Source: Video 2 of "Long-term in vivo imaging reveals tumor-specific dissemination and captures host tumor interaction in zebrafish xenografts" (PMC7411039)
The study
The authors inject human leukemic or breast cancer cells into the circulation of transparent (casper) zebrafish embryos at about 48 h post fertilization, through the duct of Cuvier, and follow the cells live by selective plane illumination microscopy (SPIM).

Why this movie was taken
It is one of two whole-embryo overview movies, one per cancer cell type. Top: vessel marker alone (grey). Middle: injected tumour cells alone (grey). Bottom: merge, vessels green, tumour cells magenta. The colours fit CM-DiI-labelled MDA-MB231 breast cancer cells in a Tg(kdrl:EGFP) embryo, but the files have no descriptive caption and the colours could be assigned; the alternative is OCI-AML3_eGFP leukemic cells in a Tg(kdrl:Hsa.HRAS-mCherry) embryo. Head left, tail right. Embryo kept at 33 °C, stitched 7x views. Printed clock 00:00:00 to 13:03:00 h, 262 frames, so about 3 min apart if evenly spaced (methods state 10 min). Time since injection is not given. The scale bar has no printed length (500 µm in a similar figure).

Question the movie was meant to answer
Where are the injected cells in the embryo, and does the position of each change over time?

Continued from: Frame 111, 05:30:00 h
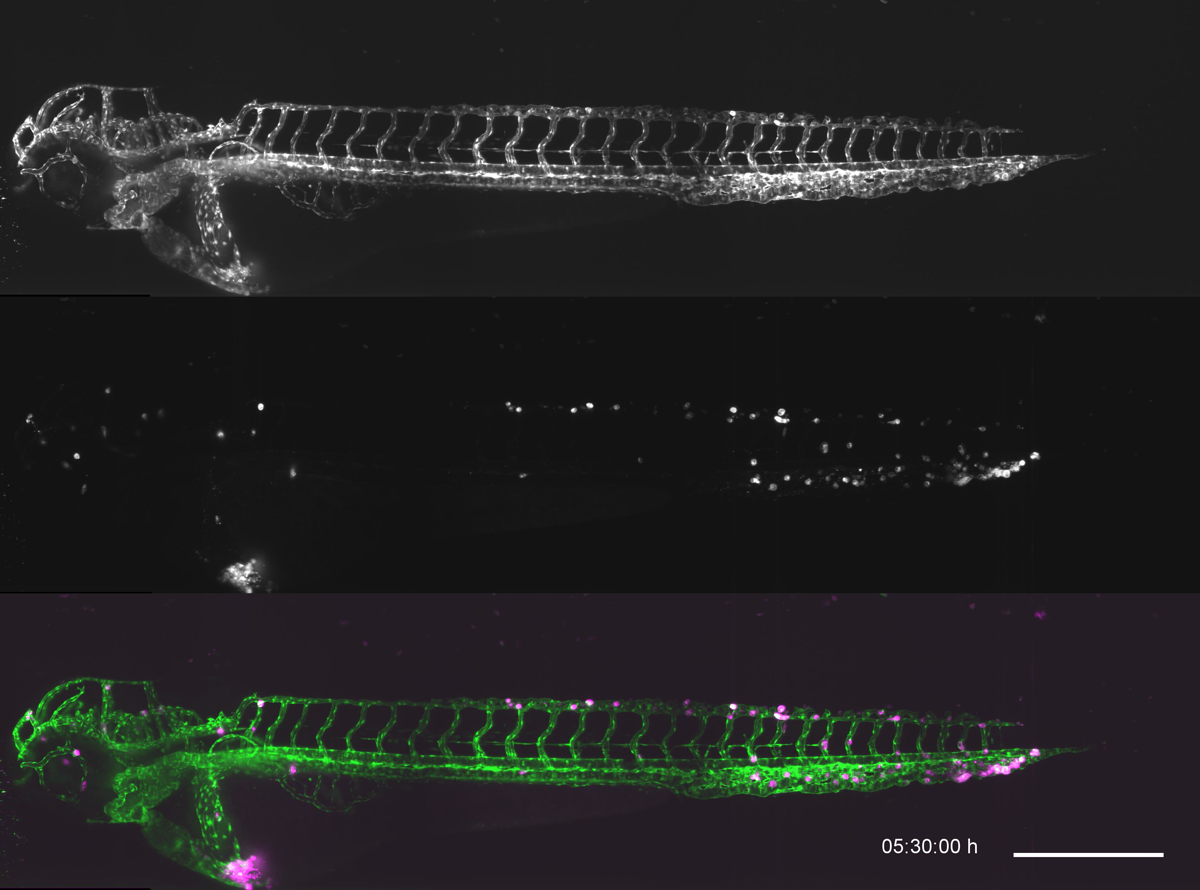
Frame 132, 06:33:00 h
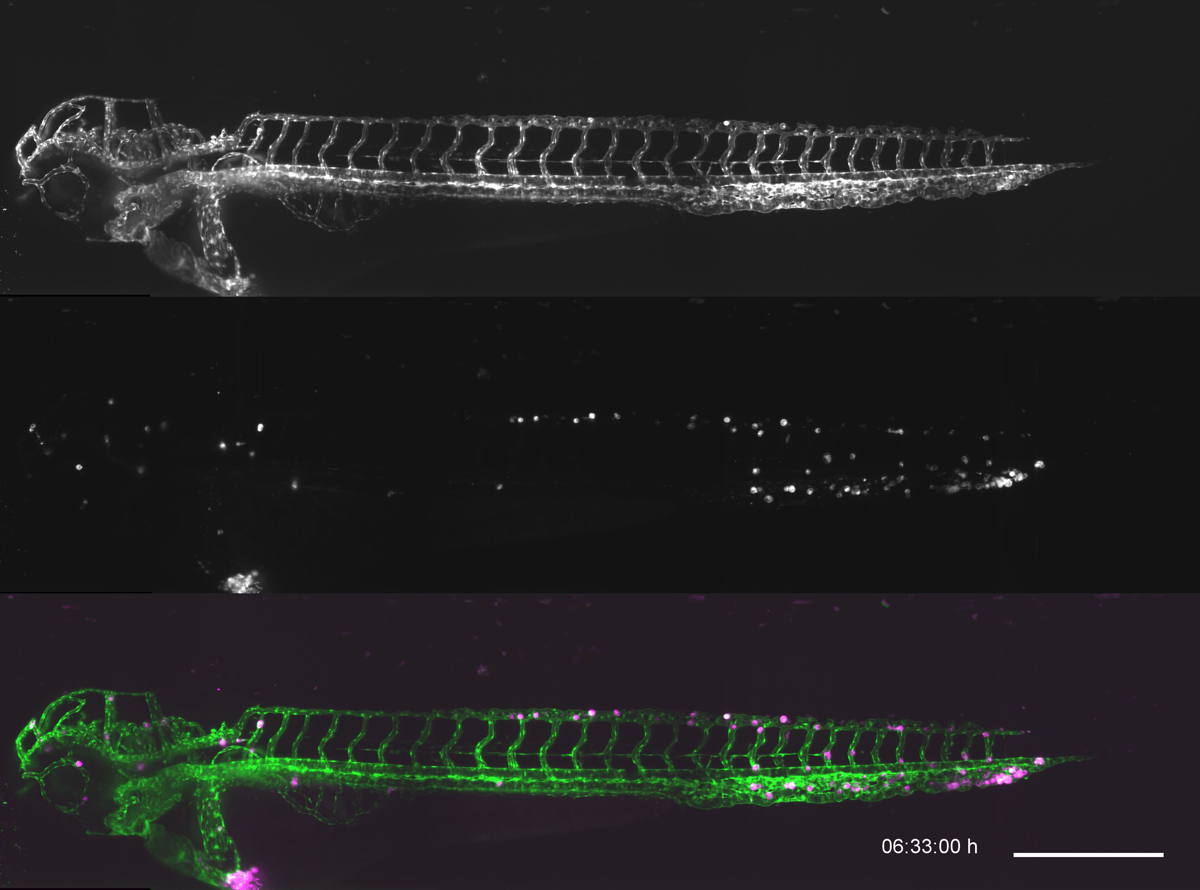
Cells that seemed to be holding are moving again, and one leaves the dorsal vessel for the plexus. By 05:33 a bright cell separates from the looped group, moves about one segmental tailward along the dorsal vessel by 05:36, and is gone by 05:39, when an equally bright cell appears in the plexus directly below. Most simply it was swept down a venous segmental within three minutes; it then creeps headward. The rest of the looped group is now compact.

The mid-trunk cell beside the axial vessels stays until about 06:00, then creeps headward with increasing steps. That direction fits the cardinal vein, and the slow pace suggests repeated adhesion and release, or crawling, rather than free flow.

The bright cell at the front of the dorsal vessel begins to sink into the foremost segmental by 06:33, behind the smaller body. It had climbed the next vessel back, so this completes a passage up one segmental and down its neighbour, as in an artery-vein pair.

New cells still arrive. One appears as a streak near the anterior axial vessels at 05:51; a compact cell lies farther tailward by 06:00 and stays. Another appears in the mid-trunk dorsal vessel near the closely spaced pair and stops. Fainter cells spread headward from the tail-tip mass; its core and the duct group stay.

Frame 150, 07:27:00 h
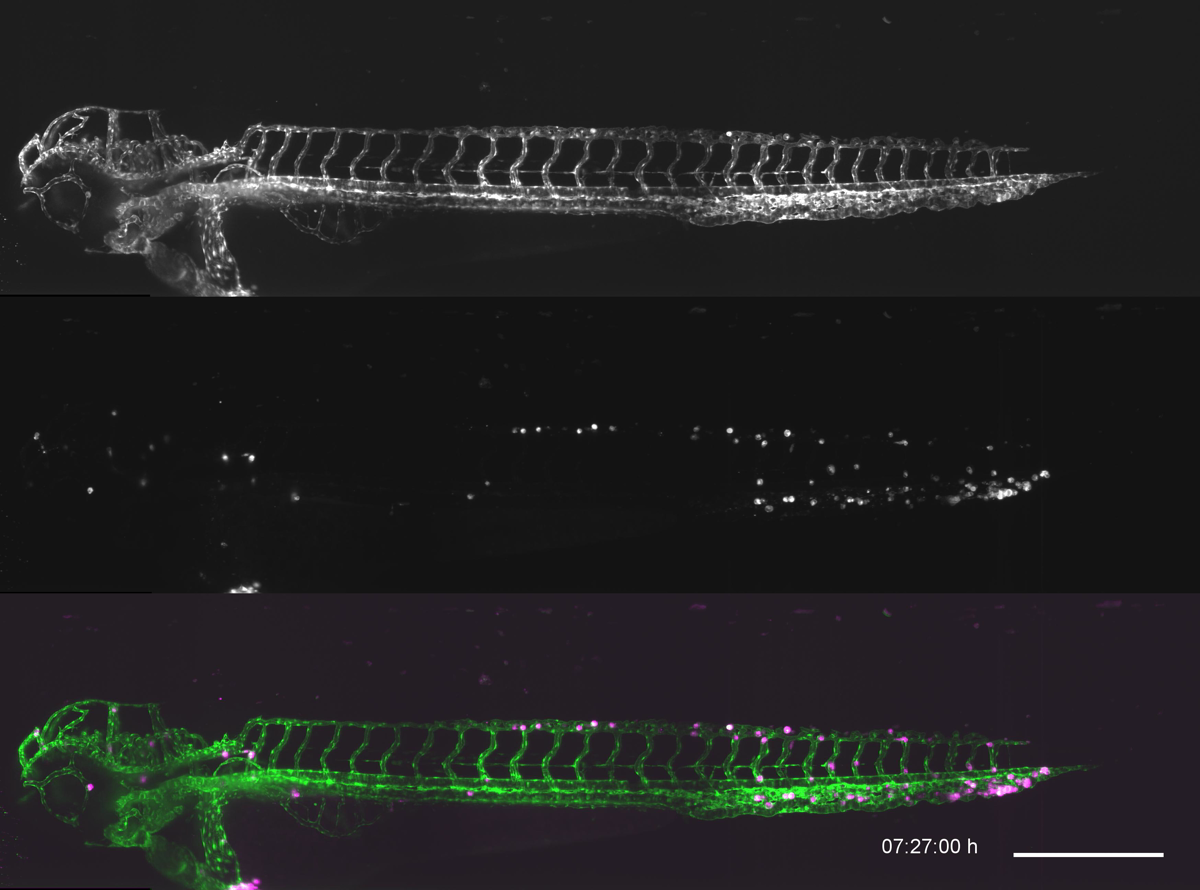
Tumour cells outside the settled pool keep creeping rather than flowing. The mid-trunk cell in the axial vessels advances headward by about one segmental-vessel spacing in 54 minutes, consistent with cardinal venous drainage. If the bar is 500 µm, that is roughly 2 µm/min: far below free flow, and quick for typical breast cancer crawling. Flow pushing a cell that repeatedly sticks to endothelium therefore seems likelier, though crawling remains possible.

At 06:54 two cells lodge together at the lower ends of neighbouring mid-trunk segmentals. The one nearer the head stays while the creeping cell passes beneath it; the other edges upward and is gone by 07:24, as if released by arterial flow.

The bright cell continues down the foremost segmental, slowing after about 07:00, with the fainter body below it, in keeping with venous drainage there. Near the eye, a long-held cell leaves its place by about 06:45 and creeps around the back of the eye, so head cells also loosen.

Most dorsal-vessel cells and the core of the tail-tip mass hold, while a few plexus cells still edge headward. The duct group's apparent shrinkage is not evidence of cell loss, because embryo drift carries it partly out of view.

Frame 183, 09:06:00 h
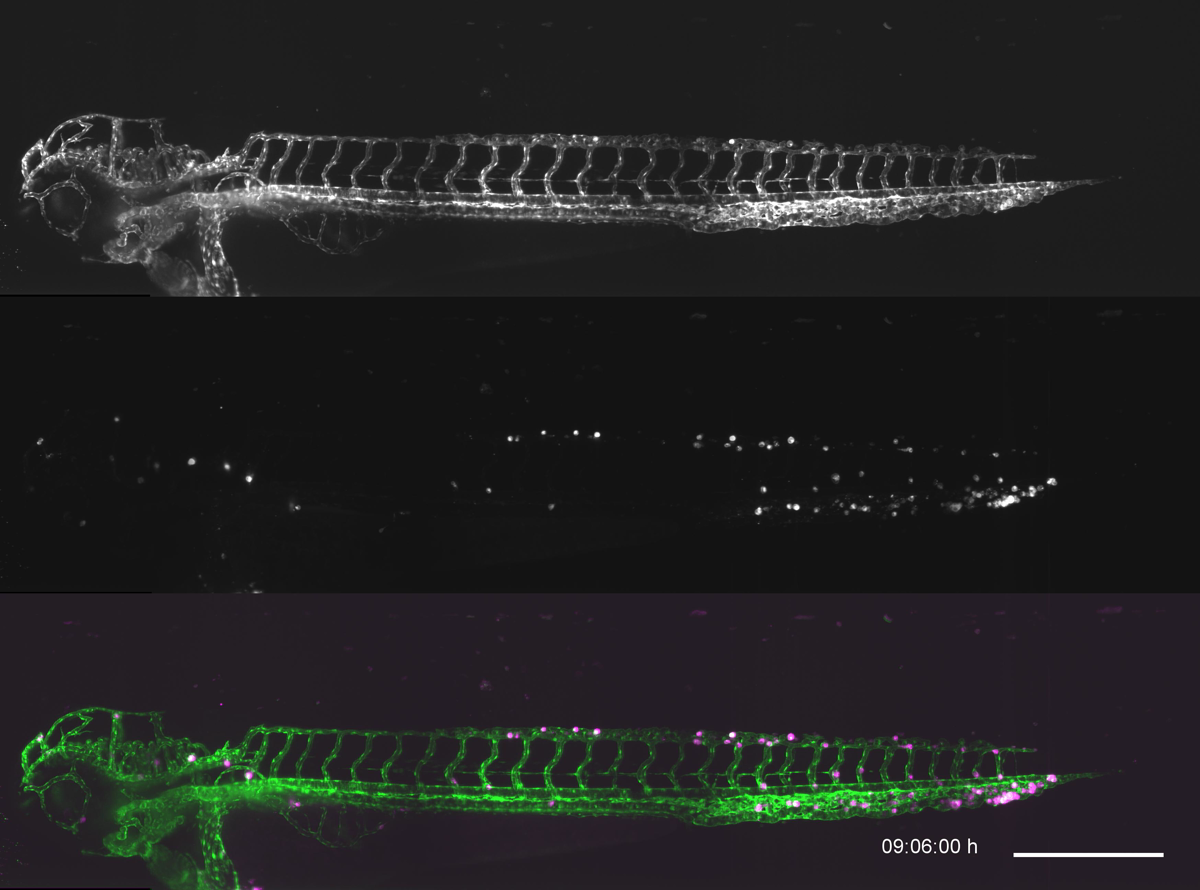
Segmental vessels are still draining tumour cells from the dorsal vessel, while some slow or lodged cells leave abruptly. The mid-trunk cell creeping along the axial vessels is still visible at 07:42 but gone by 07:48, probably released into cardinal venous flow, although its exit is not seen. Its neighbour at a segmental base holds.

Ahead of the mid-trunk dorsal group, a cell sits at a segmental's top by 08:48, is partway down at 08:51 and low in the vessel at 08:54, then slows: rapid passage followed by delay. Farther tailward, a cell low in the segmental that drained another cell hours earlier slides into the vein by about 09:03. Meanwhile a small faint body moves steadily headward along the cardinal vein from 08:39 to 08:57, roughly 20 µm/min if the bar is 500 µm. It may be a fragment or small cell rolling on the wall. The bright cell in the foremost segmental also keeps descending.

In the head, a cell lodges beside the hindbrain by 08:42. The cell near the eye keeps creeping around its back, below 1 µm/min, and fades by 09:06. The mid-trunk dorsal group rearranges slightly; the tail-tip mass, most plexus cells and rear dorsal-vessel cells hold. The duct group has drifted almost out of view and can no longer be judged.

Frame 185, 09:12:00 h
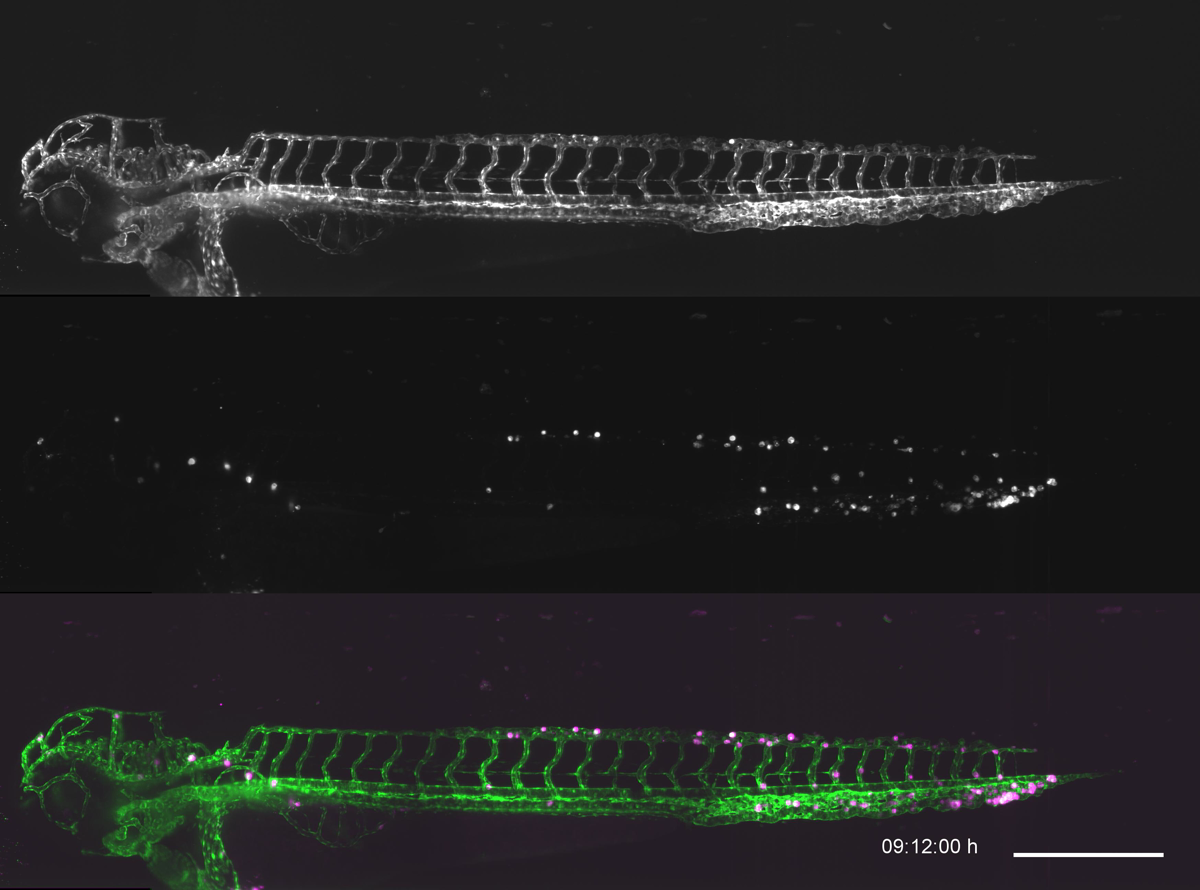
Venous drainage and blood-borne redistribution continue, with one tumour cell leaving a mid-trunk segmental as another lodges near the anterior axial vessels. The cell low in the segmental moves slightly farther down and becomes thinner and fainter at 09:09, then is gone at 09:12. This supports its descent, probably followed by rapid release into the cardinal vein, although its exit is not seen. The cell that had crept around the back of the eye also fades out by 09:12, so arrest lasting hours can still end, though it may simply have gone too deep to see.

At 09:12 a compact cell appears at the base of an anterior segmental, just tailward of the bright cell that is descending nearby. It was absent three minutes earlier, so blood flow probably delivered it. This is the vessel that carried a cell upward at about 04:50, so arrival through the aorta is most likely. It is brighter than the departed cell. One frame cannot show lasting arrest.

The bright anterior cell descends only slightly, while the mid-trunk companion, dorsal-vessel cells, most plexus cells and the tail-tip mass hold.

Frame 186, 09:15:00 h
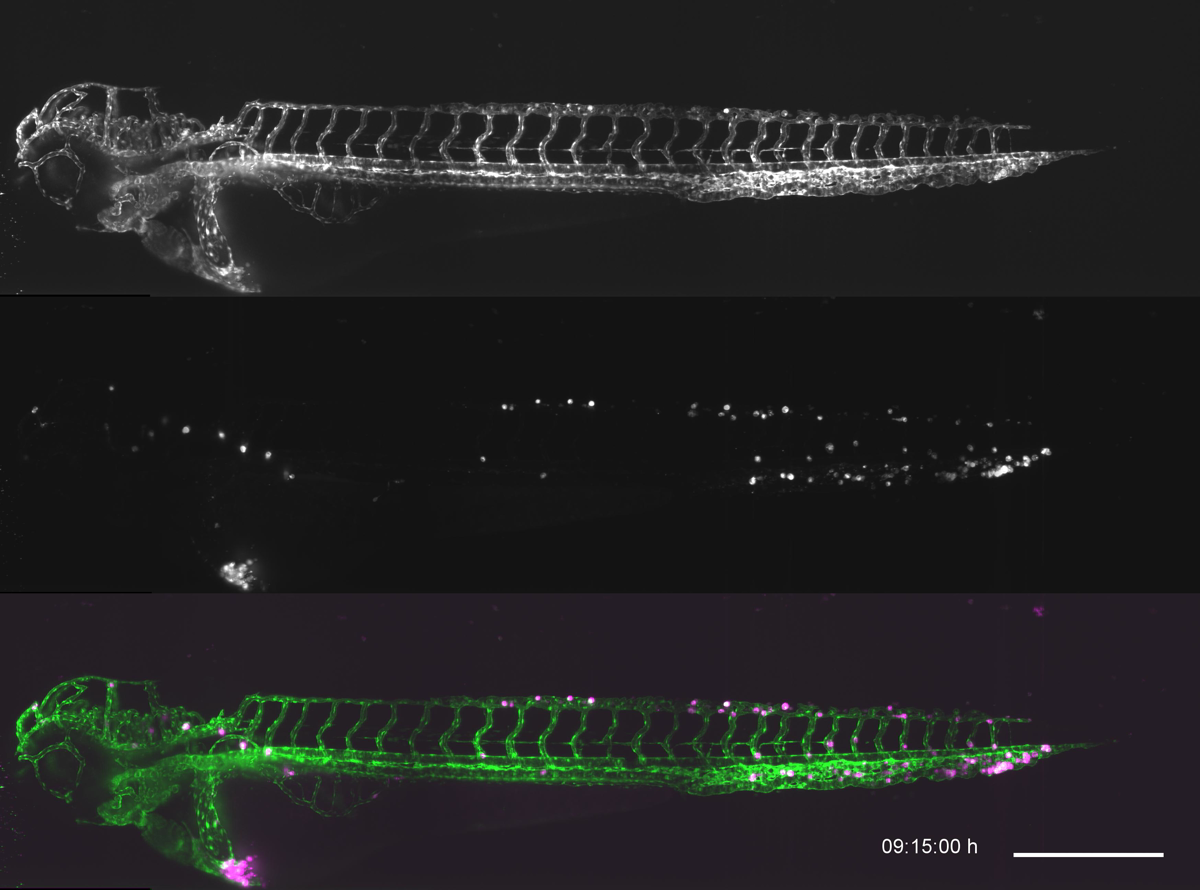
The duct of Cuvier still holds its tumour-cell group after more than nine hours, so this is one of the most stable reservoirs in the embryo. The group is back in view as a compact cluster of distinguishable cells at the yolk-side end of the duct, because the whole embryo has shifted in the field. This confirms that its earlier disappearance was drift, not loss of cells, though a few could have left unseen. Crowding, cell-cell adhesion or slow flow near the probable injection site may hold it there; the overview cannot separate these.

Elsewhere, no tumour cell clearly changes place relative to its vessel. The cell that lodged at the base of an anterior segmental by 09:12 is still there, so it was at least briefly arrested and not simply passing. Its bright neighbour, the mid-trunk cells, the dorsal-vessel cells, the plexus cells and the tail-tip mass also hold. Three minutes is too short to call any of these permanent.

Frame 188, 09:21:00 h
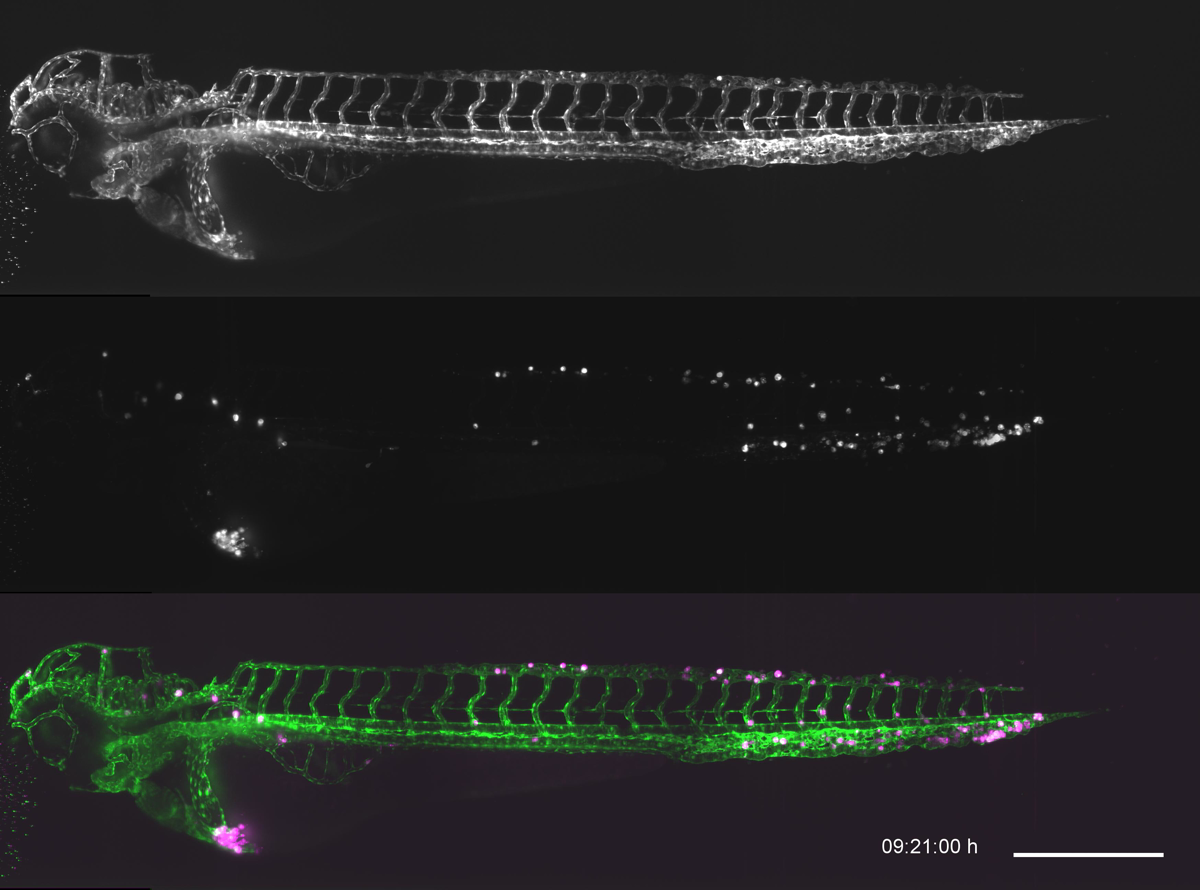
The tumour cells are in a quiet phase: over these six minutes none clearly enters, leaves or changes vessel. The whole embryo shifts in the field, and most cells move with the endothelium around them, so this displacement is drift and not migration. The cell that lodged at the base of an anterior segmental by 09:12 has now stayed for at least nine minutes. That is far too long for free flow, so it is held by adhesion or a tight fit, although earlier cells left similar sites after comparable waits.

Measured against the vessels, the bright neighbour in the foremost segmental still slips down by some 6 µm if the bar is 500 µm, while neighbouring cells stay fixed. Slow venous drainage therefore continues beneath the apparent stillness.

The dorsal-vessel cells, plexus cells and tail-tip mass keep their arrangement. The duct group is now more completely in view and remains compact, with no sign of cells dispersing from it. This supports stable retention there, but cannot separate adhesion from weak flow.

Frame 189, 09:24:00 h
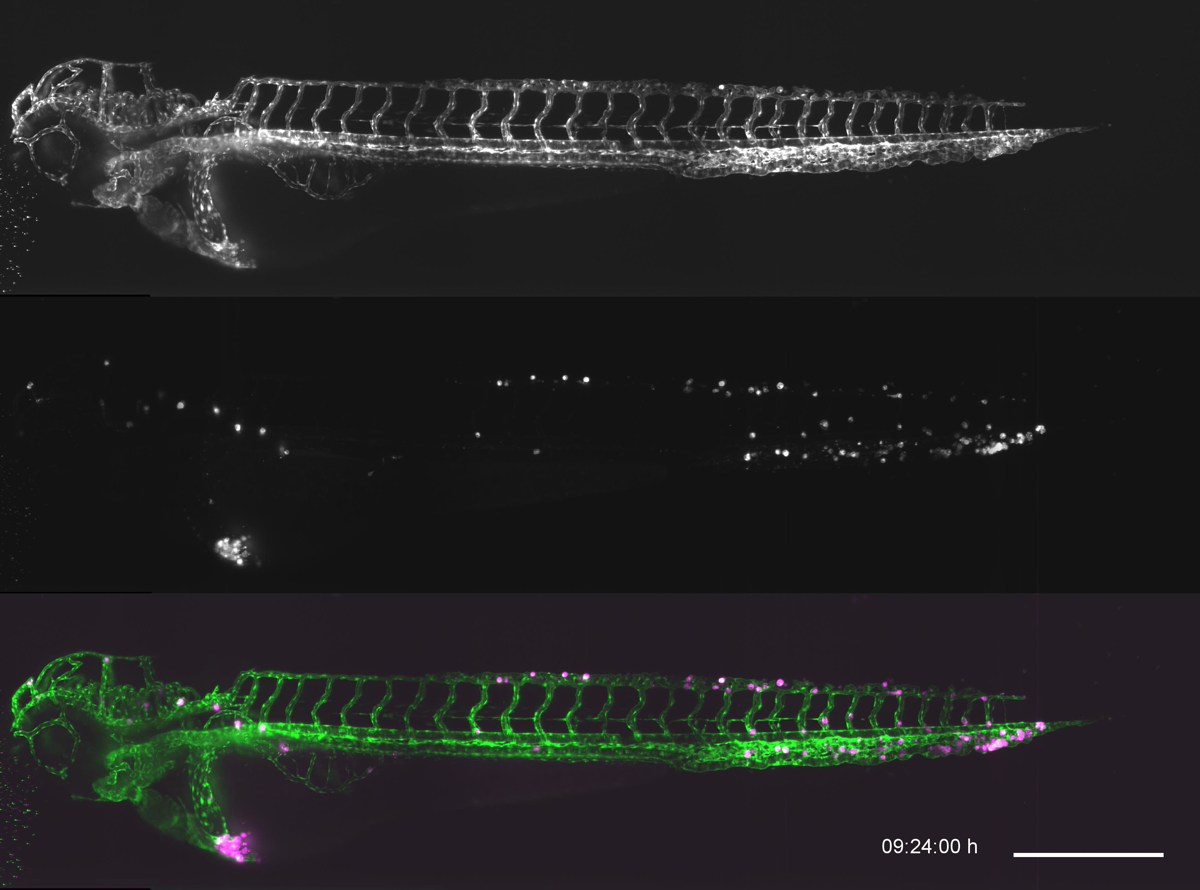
The tumour cells remain in their quiet phase, and over these three minutes none clearly enters, leaves or changes vessel. The embryo drifts in the field, carrying endothelium and tumour cells by the same amount, so the dorsal-vessel, plexus, tail-tip and duct cells keep their arrangement. Cells being carried freely by blood would not stay so closely matched to the vessel wall, so these are held by adhesion, tight fit or very slow local flow, or may already lie outside the lumen; this overview cannot tell which.

The cell at the base of an anterior segmental has now stayed for at least 12 minutes, still within the range after which earlier cells came loose. Its bright neighbour slips a few micrometres farther down the foremost segmental, a shift close to the measurement limit but in the same direction as before. The mid-trunk cell beside the axial vessels moves too little to judge over three minutes, which does not show that it has stopped.

